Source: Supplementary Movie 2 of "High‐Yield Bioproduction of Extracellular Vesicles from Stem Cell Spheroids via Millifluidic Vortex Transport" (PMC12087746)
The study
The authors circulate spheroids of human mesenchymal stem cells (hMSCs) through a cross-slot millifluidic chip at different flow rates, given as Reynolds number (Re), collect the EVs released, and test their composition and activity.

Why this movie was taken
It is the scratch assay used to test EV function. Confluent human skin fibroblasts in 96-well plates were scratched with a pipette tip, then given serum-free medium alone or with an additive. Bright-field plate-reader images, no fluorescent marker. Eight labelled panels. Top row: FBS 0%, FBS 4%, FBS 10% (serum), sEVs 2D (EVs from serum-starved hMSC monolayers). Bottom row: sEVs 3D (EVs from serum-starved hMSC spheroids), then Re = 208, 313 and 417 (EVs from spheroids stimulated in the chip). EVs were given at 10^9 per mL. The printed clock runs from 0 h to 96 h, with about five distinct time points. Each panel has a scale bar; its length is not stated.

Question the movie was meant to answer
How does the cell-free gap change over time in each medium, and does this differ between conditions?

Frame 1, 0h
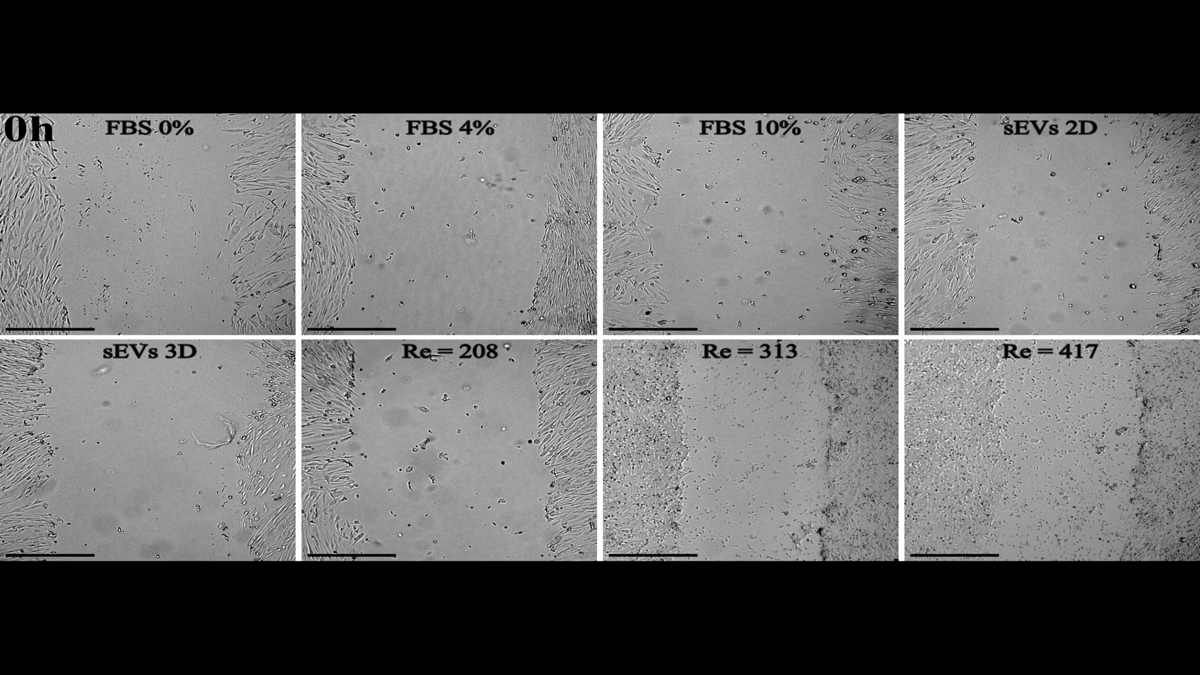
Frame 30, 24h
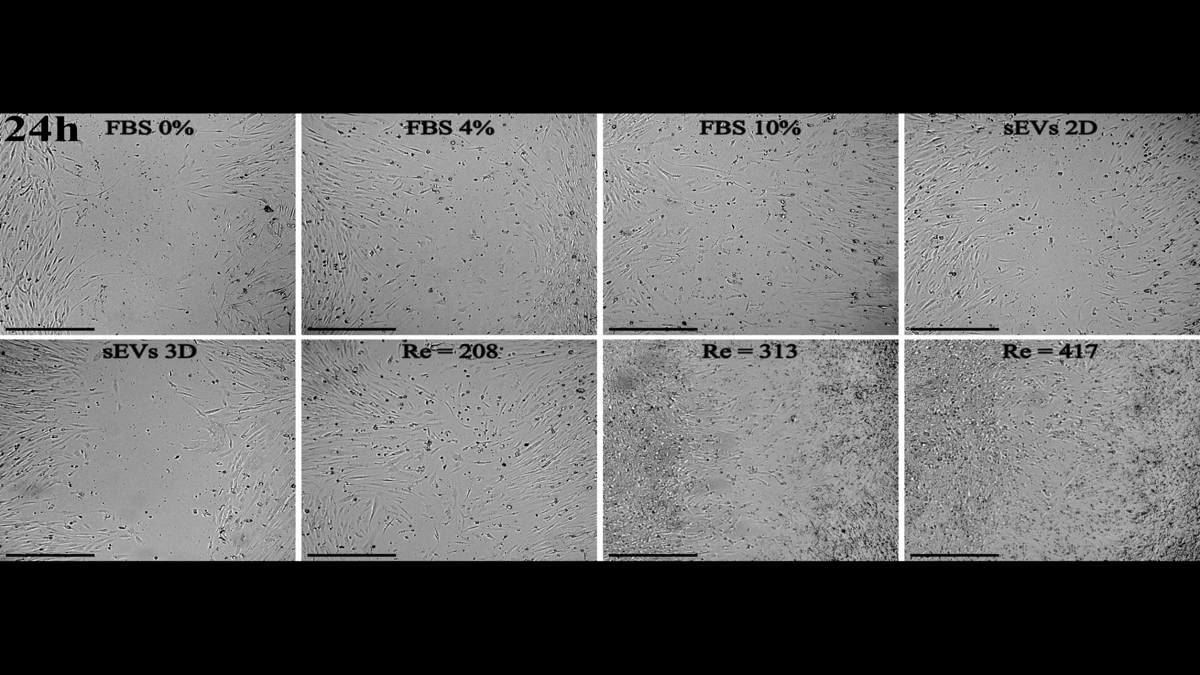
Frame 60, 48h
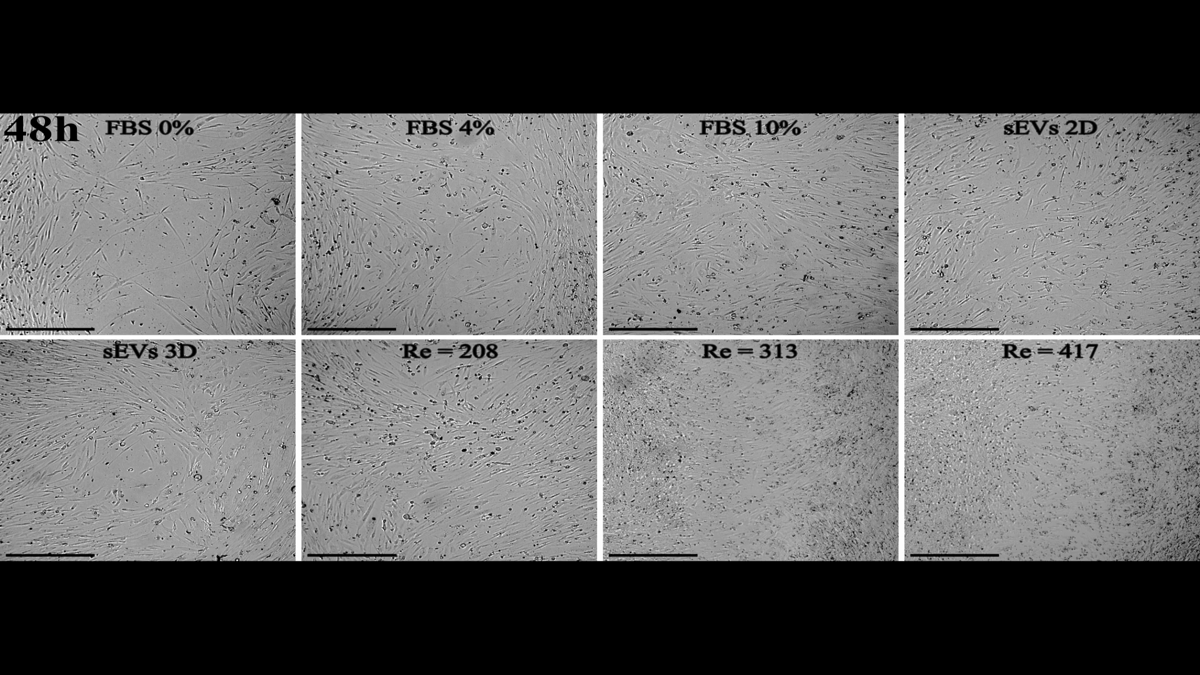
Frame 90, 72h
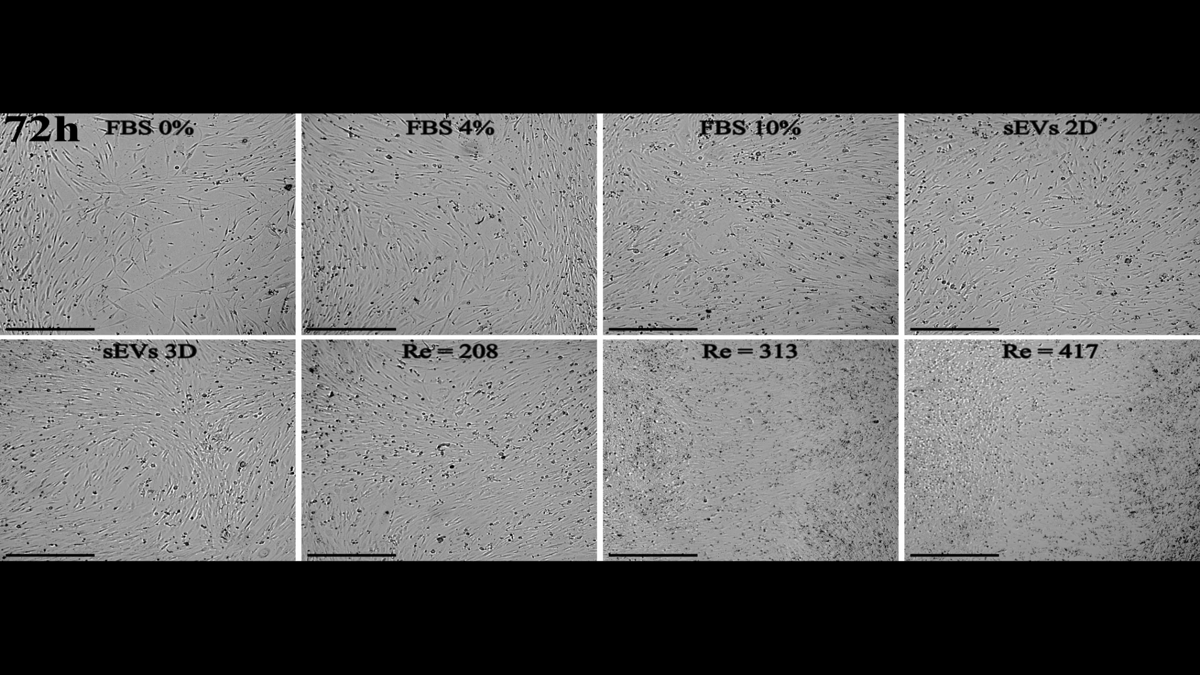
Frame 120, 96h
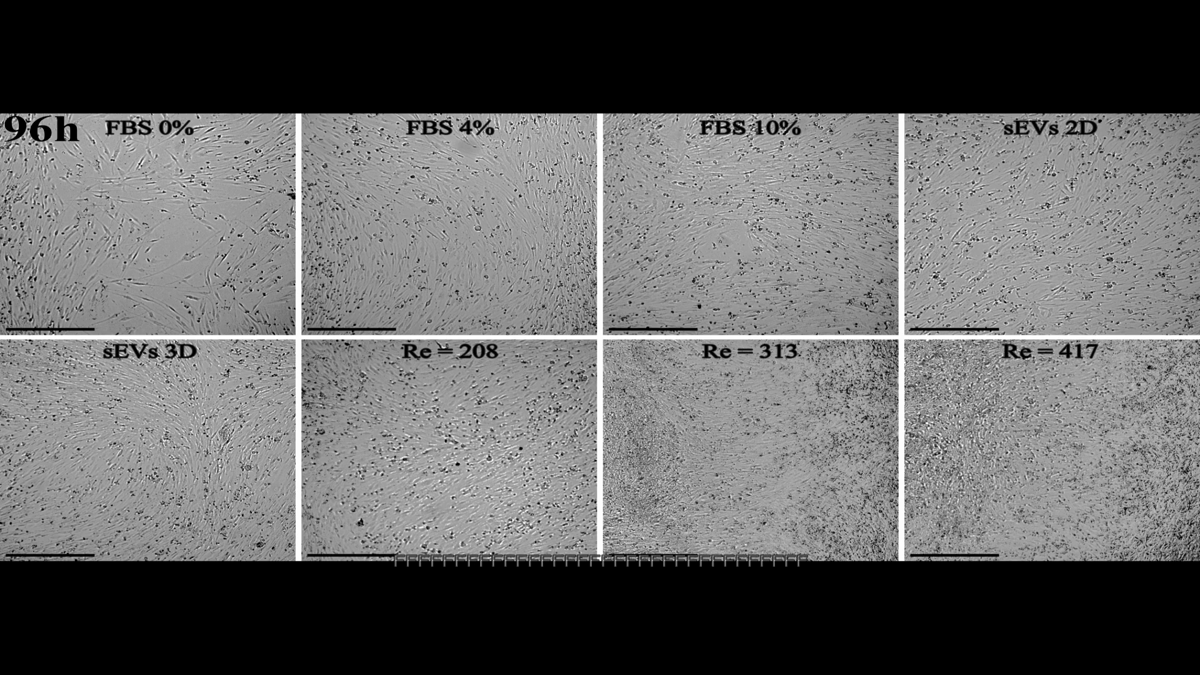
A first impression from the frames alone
Granular particles cover the fibroblast sheets only in the two highest-flow wells, with a sharp step at the cut at 0 h. Seen: at 0 h both wells have dense fine granules over the sheets and only scattered ones in the gap; the other six wells, including Re = 208, lack this. Inference: particles that fell randomly from medium added after scratching should also land on bare substrate. So either they were on the cells before wounding (well or plate history, contamination, precipitate), or material in the high-flow preparations sticks very selectively to cells or matrix (for example EV aggregates or spheroid fragments released above a flow threshold between Re 208 and 313). The first makes these wells unfair comparisons. The second would be a flow-dependent change in the product that a particle-number dose of 10^9 per mL does not capture.

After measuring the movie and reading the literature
Specks in two wells before wound closure began
In a wound-closure test, the two wells given vesicles from the fastest flows were already full of small specks at time zero, on the cells and in the gap; specks of similar size later build up in wells without vesicles, so they are probably cell debris from the culture, but no image taken before scratching exists to prove it.

The tests that would settle the cause (pre-scratch images, an untreated well of the same batch, stains, the preparation on bare plastic) cannot be run on this movie. What follows is seen in eight wells, one field each; the cause is inferred.

Seen: 2 of 2 high-flow wells, and 0 of 6 others, start granular: 737 and 879 dark spots at 0 h against 172-235. Re 208 belongs with the controls. But in both wells the gap is speckled too, 8.4 and 14.4 per 1000 px2 against 1.1-4.6. Adding that speckle to clean sheets leaves an excess on 4 of 4 sheets at a lenient threshold and on 1 of 4 (Re 313 left) at two stricter ones. The sharp step is real on one sheet and uncertain on three, so 'very selective' sticking is not needed.

Inferred: debris from denser or older fibroblast sheets is the likeliest source (about 70%). Specks of similar size occur without vesicles, in the FBS 0% gap at 0 h and in FBS 4% at 96 h, there mainly over the old sheets. The scratches in the two wells are also narrower, 92 and 113 px against 167-186, a difference made before vesicles could act and seen again in Fig 5 d7/d8. Against this: the sheet preference is clear in only 1 of 6 other wells, and the high-flow specks are fainter than those in the controls, so they may not be the same material.

Vesicle aggregates are unlikely because bare substrate is covered too, but the mass-balance argument holds only if specks are well above 1 um. Spheroid fragments remain possible (about 12%); the paper reports intact spheroids up to Re 313.

Consequence, untested: the paper scores covered area with no 0 h subtraction described. A simple threshold calls the 0 h gap 12.7% and 19.8% covered in these wells against 3.4-5.8% in six others, and they rank highest at five of five thresholds. Published advantages over Re 208 are about 3-9 points, my reading of Fig S9. The sizes are comparable, but my measure fails in these same wells at 48-72 h, the authors' segmentation may reject specks, and their n is 6-15. I do not claim the published effect is wrong.

Debris is a known scratch-assay hazard: PMC10514857 washes it away and PMC7991799 filters it. New here is only a caution about two wells.

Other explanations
1. Fragments from spheroids carried in the high-flow preparations (about 12%). Missing test: the preparation on a cell-free well. For: specks lie on bare substrate in 2 of 2 wells and are denser in the Re 417 gap; dead cells and debris rise with Re, about 25% mortality at 417; pre-clearing was 2000 g for 10 min. Against: no spheroid damage reported up to Re 313, yet Re 313 sheets are as granular as 417; SEC column step.
2. EV aggregates sticking selectively to cells or matrix (about 4%). Against: 8-14 spots per 1000 px2 on bare substrate; NTA and cryoTEM sizes alike at all Re. Mass balance (assuming 0.1 mL, 0.32 cm2, 0.1-0.15 um EVs, 150 um bar): at 2.1 px diameter, gap specks need 13-80 times the EV volume; at 1 um only 0.3-1.8 times. Size is near resolution, so mass balance does not exclude it. For: the Re 313 left-sheet excess at every threshold.
3. Precipitate or microbes (about 9%). Not excluded without stain or higher magnification. Spot number does not grow explosively.
4. Focus or magnification as the sole cause (about 5%). Against: shading alike in FBS 10% and sEVs 2D, without granules; elongated objects at 24 h are not thinner (minor axis 1.75-2.34 px against 1.42-1.82). For: they are slightly shorter (8.6-9.3 against 9.3-11.0 px), so a small scale difference stays open.

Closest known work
Nearest: PMC10514857 (opened in passages): fibroblast and keratinocyte scratch protocol; plates washed several times to remove debris before the 0 h image. Same hazard; no EVs.
PMC7991799 (opened in passages): bright-field wound segmentation filters small debris; about 5% of images fail, usually with floating debris or crawling cells.
PMC10464081 (opened in passages): narrower scratches in HaCaT, tentatively blamed on debris on the pin; not seen in HDF.
PMC10397209 (opened in passages): CAF EVs bind matrix when abundant; fluorescent nanoscale EVs, not granules.
PMC5099918 (abstract in search only, not opened): EV aggregation.
What is left as new: only a case-specific caution, that 2 of 8 wells in this movie start speckled and they are the two highest-flow wells. No new biology.

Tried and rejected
Raw blob counts overstate the step, as clean sheets already score 5-10 per 1000 px2, hence superposition at three thresholds: it gave 4 of 4, 1 of 4 and 1 of 4 sheets in excess.
Magnification: spectral width was inconclusive; the later object-size test argues against a large change but not a small one.
Persistence: low r in the two wells is not specific, since Re 208 and sEVs 3D are as low.
Speck spacing was wider than random (6.0 against 5.2 px; 4.7 against 3.9), possibly from merging of close spots; not interpreted.
An earlier size measure gave 2.1 px here and in FBS 0% but 2.7-3.5 px in the other five gaps, whose few objects include rounded cells.
My coverage trace fails in Re 313/417 at 48-72 h (27.1, 27.9 and 25.7, 28.3% after 40 and 54% at 24 h), so it cannot reproduce the published closure in exactly the wells of interest. Calibration on six wells, r = 0.93, intercept -8, is not used for a corrected value.

